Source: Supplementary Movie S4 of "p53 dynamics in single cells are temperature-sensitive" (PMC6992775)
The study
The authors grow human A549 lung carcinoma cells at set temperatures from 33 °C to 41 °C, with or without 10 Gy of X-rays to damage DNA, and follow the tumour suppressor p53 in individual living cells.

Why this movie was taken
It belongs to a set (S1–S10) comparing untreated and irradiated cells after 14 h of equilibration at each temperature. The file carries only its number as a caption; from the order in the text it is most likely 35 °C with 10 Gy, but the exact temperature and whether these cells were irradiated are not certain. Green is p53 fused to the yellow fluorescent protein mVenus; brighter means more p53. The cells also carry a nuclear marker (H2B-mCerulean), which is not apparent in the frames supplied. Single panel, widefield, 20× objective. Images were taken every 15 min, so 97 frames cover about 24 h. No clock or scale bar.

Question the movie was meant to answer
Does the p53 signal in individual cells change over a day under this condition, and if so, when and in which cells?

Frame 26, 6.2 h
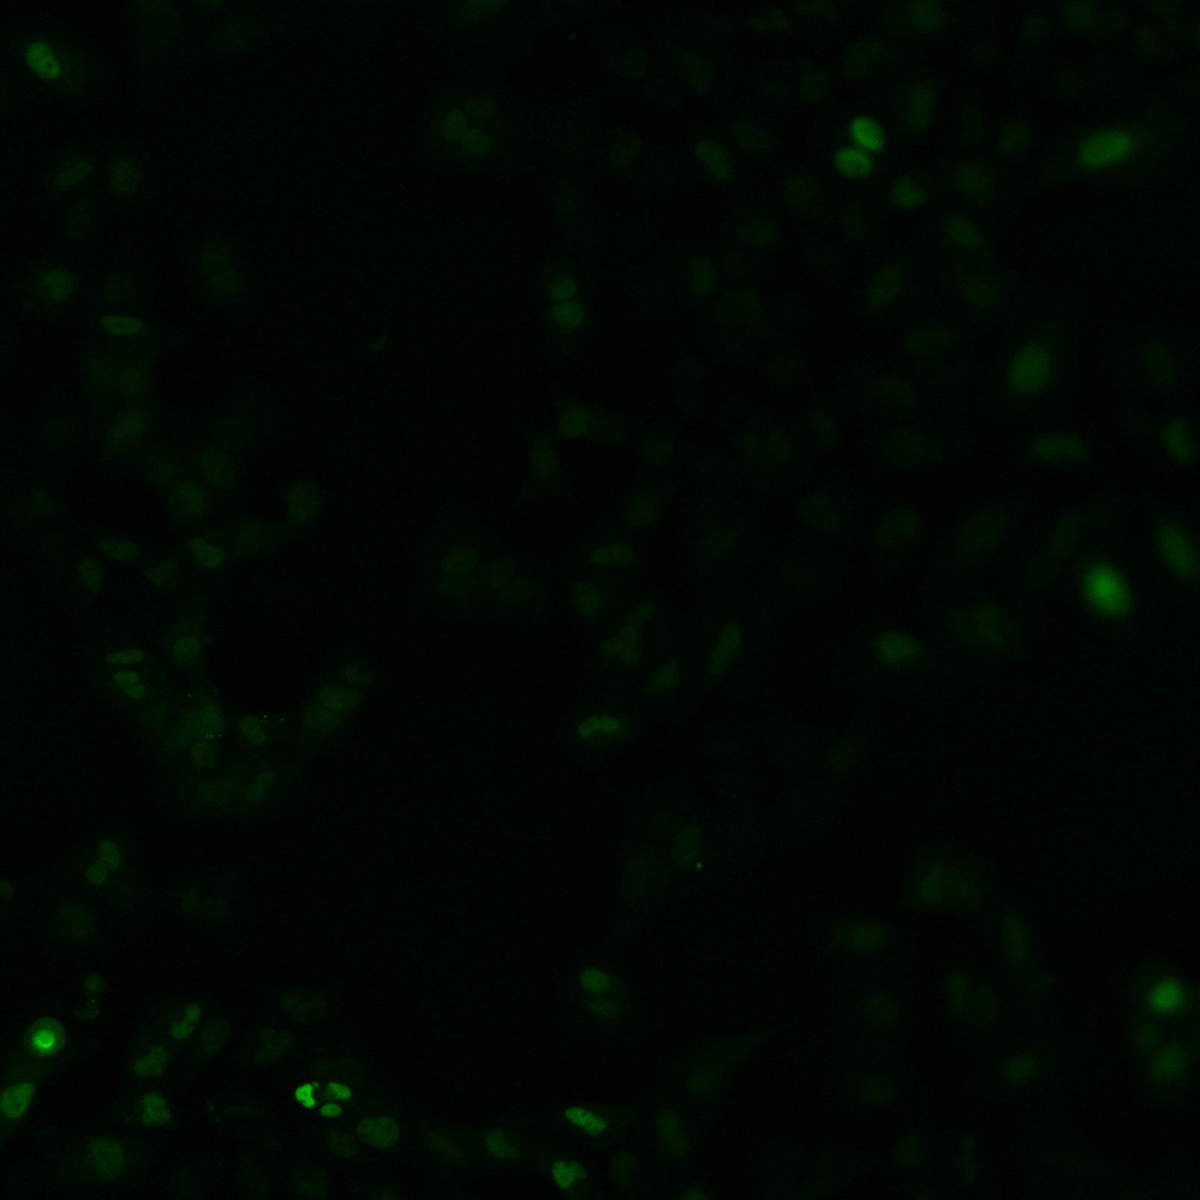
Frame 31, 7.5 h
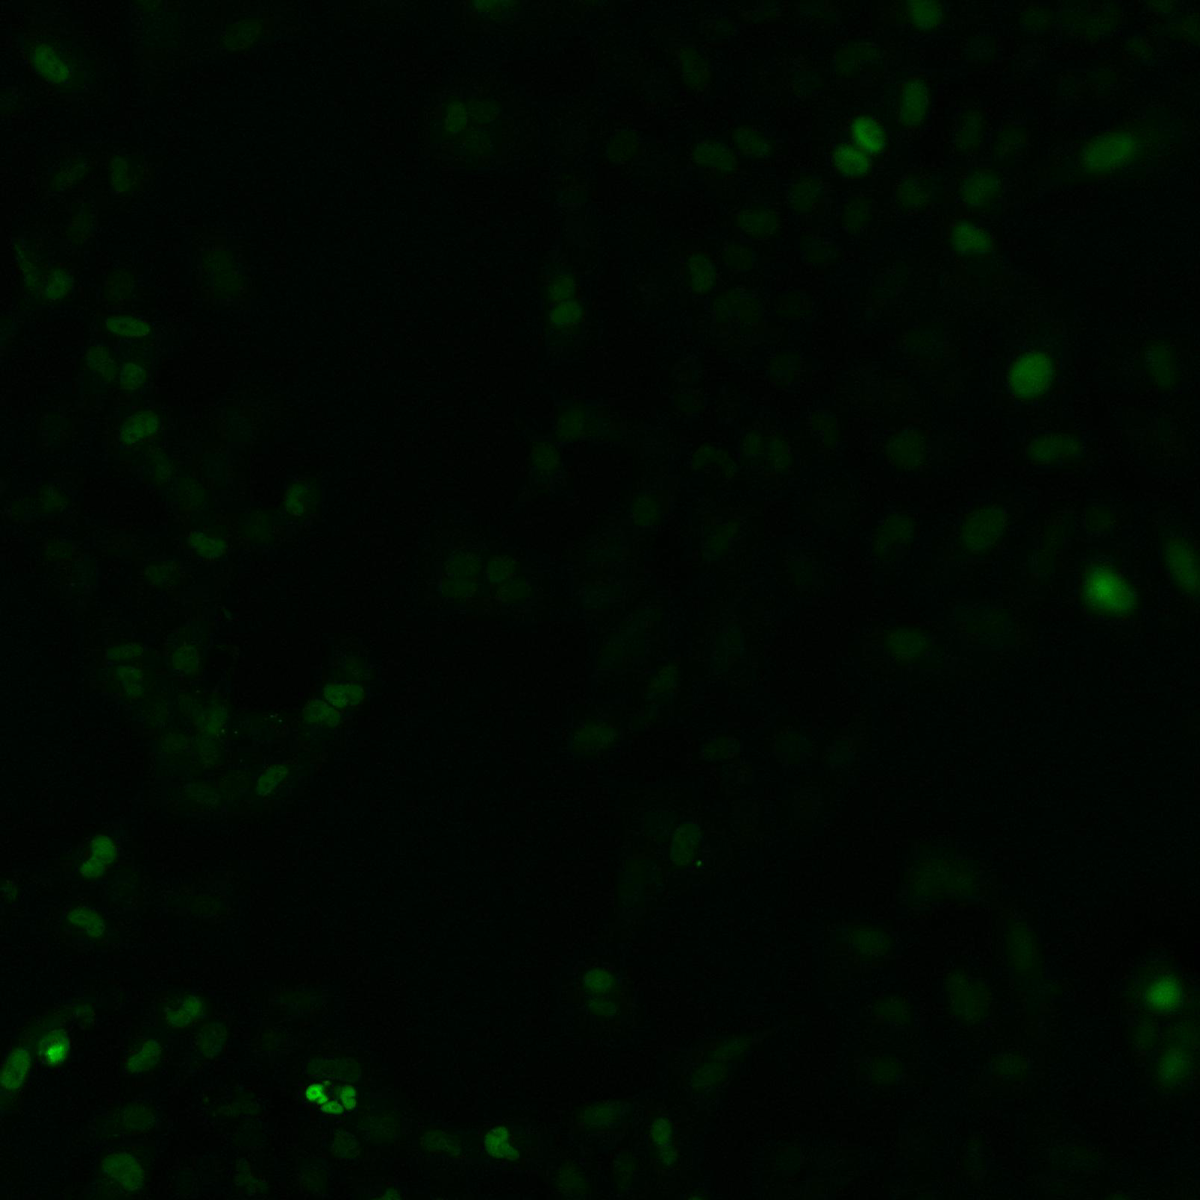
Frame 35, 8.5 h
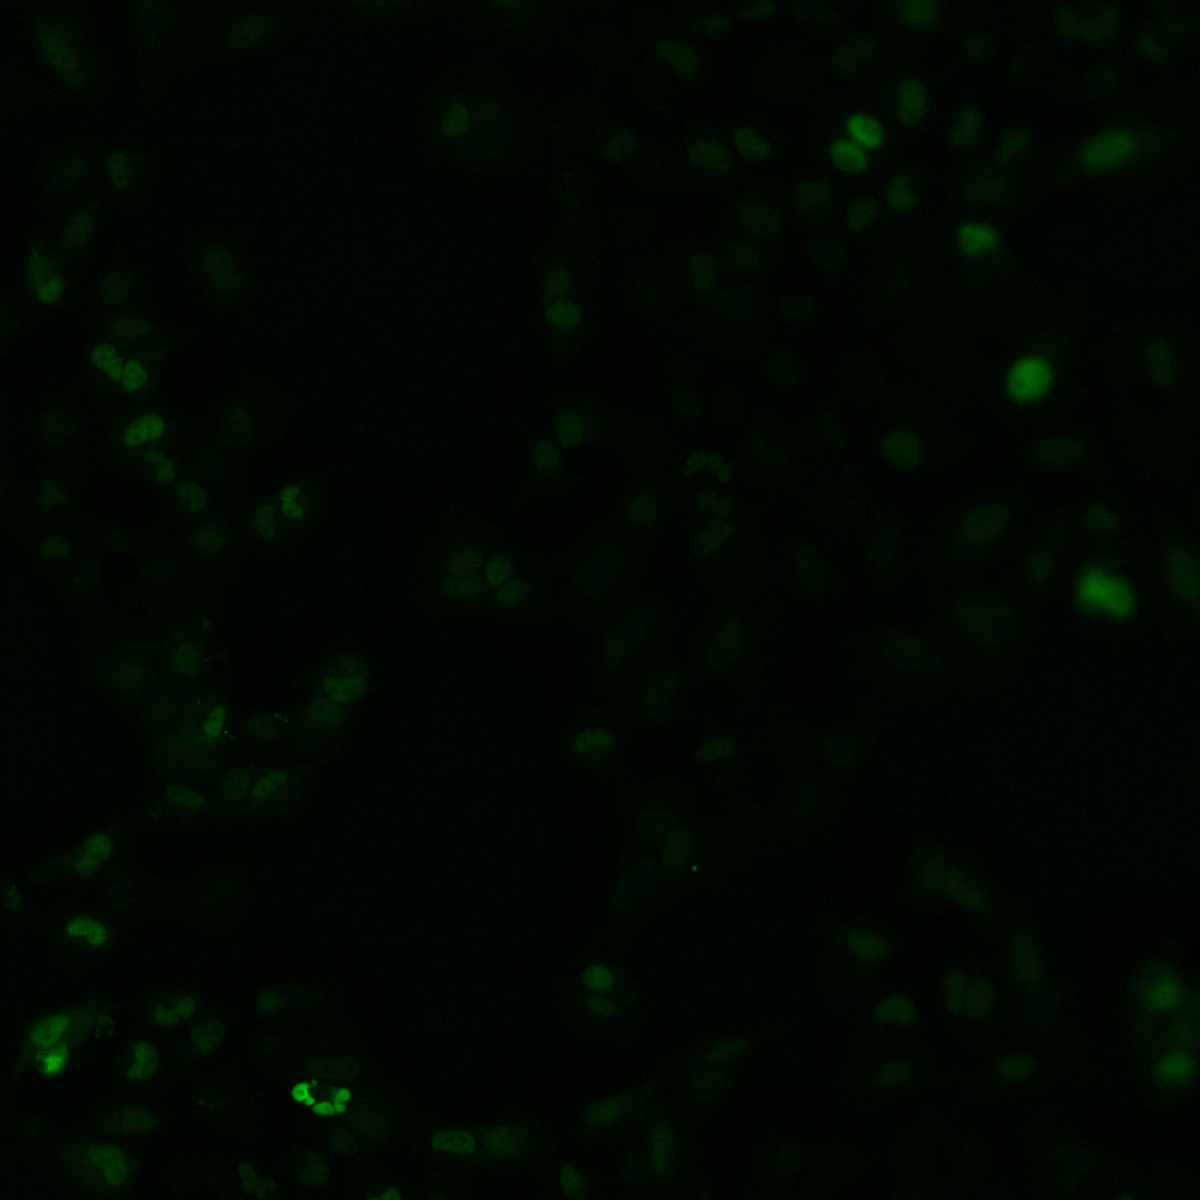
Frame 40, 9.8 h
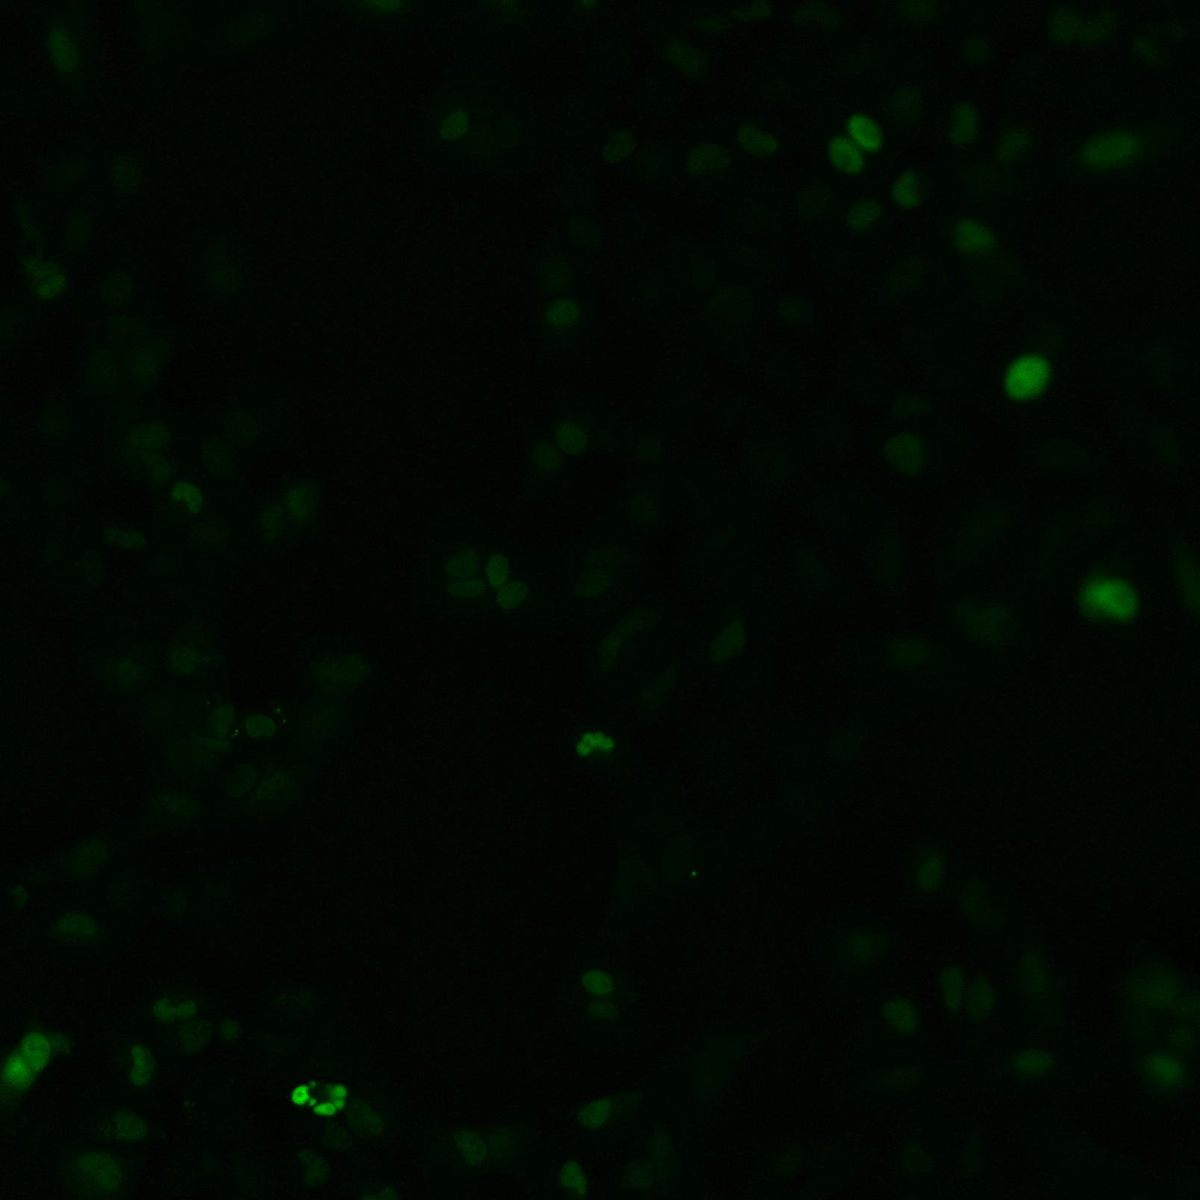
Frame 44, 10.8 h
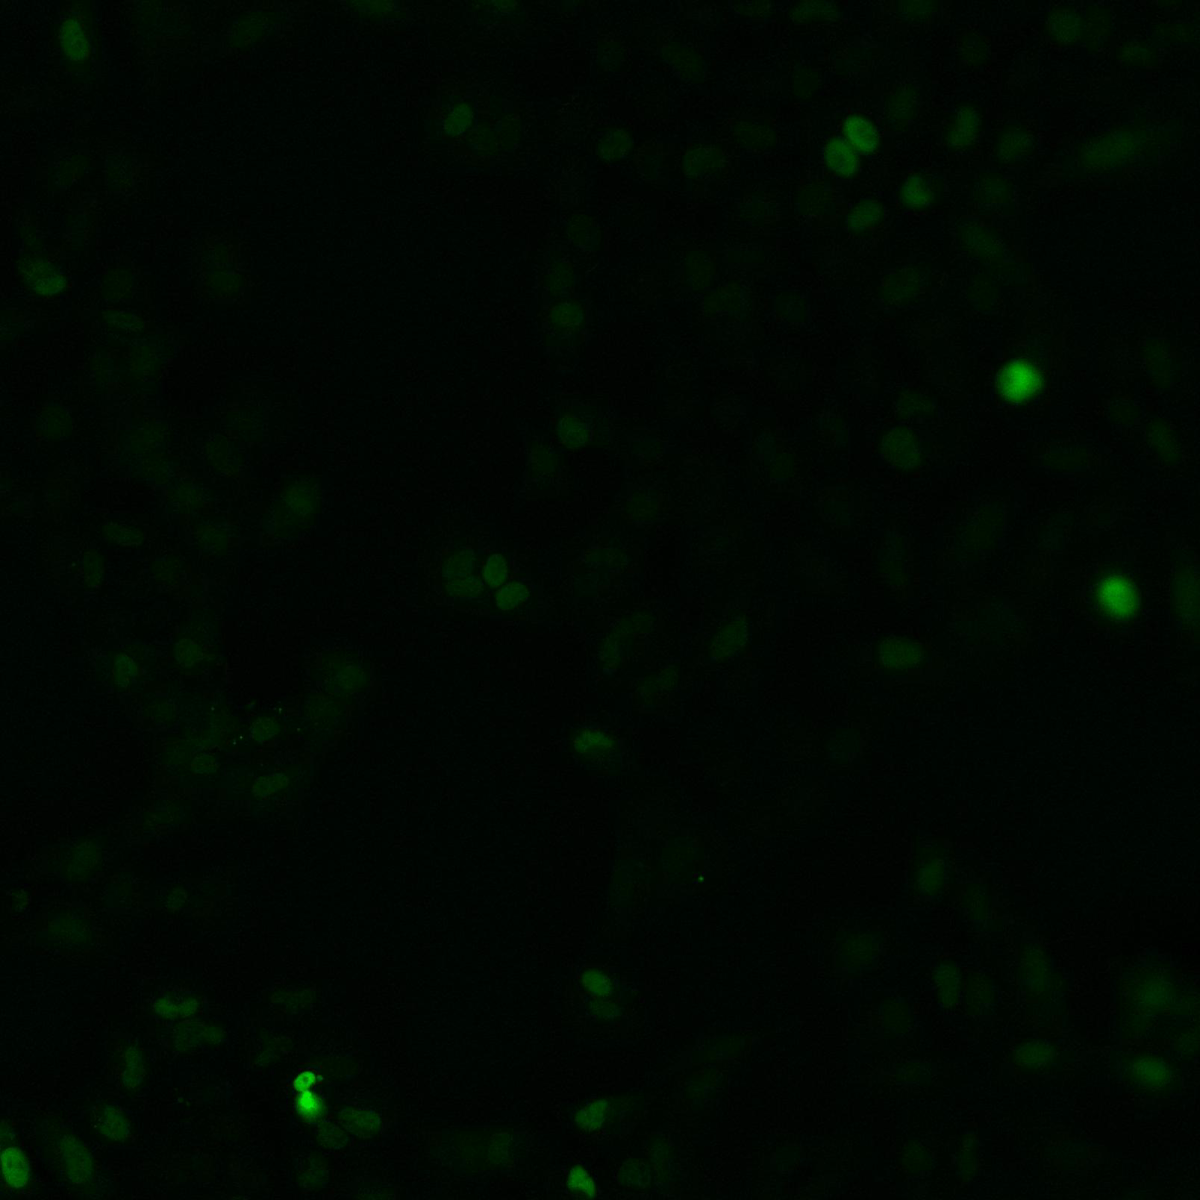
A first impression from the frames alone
A living neighbour gains nuclear p53 as it reaches a corpse, then its cytoplasm glows as the remnant disappears. The frames show the neighbour arriving from 6.2 h, its nucleus beside the remnant at 8.0-8.8 h, and the compact remnant replaced by a diffuse bright area next to that nucleus at 9.5-9.8 h. The cell then leaves toward the edge. Its nucleus is brighter than most at this stage, when the left side of the field is in decline. Engulfment by a non-professional phagocyte is established in other systems. That uptake happened here, and that contact or uptake raised p53 in the engulfing cell, are inference. An ordinary second pulse plus light spilling from the remnant is the main alternative.

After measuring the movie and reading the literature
Neighbour drags off a dying cell's remains
In one event, a lung cancer cell met a bright, probably dying neighbour and pulled it towards the image edge; its own p53 was already rising hours before contact, and the remains blurred and then left the view rather than being seen to vanish inside it.

Limits first: this is one event in one cell. Internalisation, and any effect on p53, could not be tested: there is no z-stack, membrane or H2B channel, and the host leaves the frame.

What is seen: a bright, round, probably dying cell sits almost still for about seven hours. A neighbour reaches it; the remnant changes shape and by frames 37-39 lies within the neighbour's outline, with cytoplasm on both sides. It is then carried from (54,1055) to (7,1109) by frame 42, far beyond any field shift.

Two parts of the first reading fail. First, p53 does not begin to rise on arrival. The host's nuclear signal climbs from 25 at frame 3 to 59 at frame 28, and is about 50 at first contact. It then rises again to 80 at frame 45 and 101 at frame 47. This second gain is nuclear: the contrast between nucleoplasm and nucleoli doubles. A twofold rise is common then (19 of 117 tracked objects), and one nucleus with no remnant in view rises from about 20 to about 150, although it too is unusual. In absolute size, though, the host's gain is rare: only 4 of 117 objects reach 40 units, at least one of them a remnant.

Second, the remnant is not seen to disappear. Its summed light is steady over frames 37-40 while its edges blur. It overlaps the nucleus at 41-42, and the border cuts the cell off from frame 43. The cytoplasm away from the remnant brightened a little, but had faded by frame 38, before the remnant was lost.

Other contacts are mixed. Of 3 tracked objects read as nuclei near a second remnant in this movie, 2 stay at 15-37 and 1 rises from 16 to about 60, possibly helped by spilled light. Neighbours of a fragmenting cell in Movie S3 look dim, by eye only. I found no second capture in 0 of 5 other movies by a coarse screen.

The source paper does not mention engulfment in the passages read; its Figures 1 and 2 show the repeated, heterogeneous pulses that can account for the host. Figures 3-5 were not opened. Uptake of dying cells by epithelium is known (abstracts); p53-dependent arrest after uptake of apoptotic DNA has been stated; entotic engulfment was not evident in A549. I commit to a p53 rise unrelated to the remnant, about 75%, in a cell that picked up a corpse. An effect of uptake is left open at about 8%.

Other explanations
1. Contact or uptake raises the host's p53. For: the second rise follows attachment and is large in absolute terms; 1 of 3 objects near the second remnant also rises. Against: the first rise precedes contact, the signal is lower at first contact, 2 of 3 near the second remnant do not rise. About 8-10%.
2. p53-mVenus from the remnant enters the host nucleus. For: true nucleoplasmic gain. Against: no matching loss seen in frames 37-40 and the remnant then leaves view. About 2-3%.
3. Cell contraction or rounding concentrates the signal. Footprint 4380 px at frame 33, 3663 at 37, 4040 at 38; nuclear area unreliable at the edge. About 12% as the main cause of the nuclear gain.
4. Spilled light. Does not explain the doubled nucleolar contrast; blur does explain the diffuse area at 38-42.
5. Remnant only adhering on top. Not excluded in widefield; about 35%.

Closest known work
Nearest opened: PMC2360754, which states that DNA from phagocytosed apoptotic cells triggers p53-dependent arrest or senescence in wild-type fibroblasts. Same: uptake of dead cells can engage host p53. Differs: no live p53 trace, other cells.
PMC6076230 (opened passages): live engulfment of living cancer cells, favoured by mutant p53. Same: time-lapse of cell-in-cell events. Differs: entotic engulfment was not evident in A549, targets were living, no host p53 dynamics in the passages read.
PMC7448217, PMC5712531 (abstracts only): airway epithelial and other non-professional phagocytes take up apoptotic cells.
PMC11965341 (abstract only): p53 oscillation amplitude and period vary widely between cells.
Left as new: only a live p53 trace in one possible engulfing cell, with no demonstrated effect.

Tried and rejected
Drift or stage jump as the cause of transport. Repeated frames: none, every frame difference above 1. Saturation: 3 pixels in one of the sampled frames. Digestion seen as signal loss: rejected, sum steady while sharpness falls, then exit at the edge. Pure spill for the nuclear gain: rejected by nucleolar contrast. Integrated nuclear signal: dropped, masks merge with the remnant at 33-35 and 40 and are clipped after 43. Earlier claim that nuclei beside the second remnant stay dim for hours: withdrawn, since 1 of 3 rose. The 117-object baseline uses automatic tracking with a different background from the host's disk medians and can swap or merge objects, so it is rough.

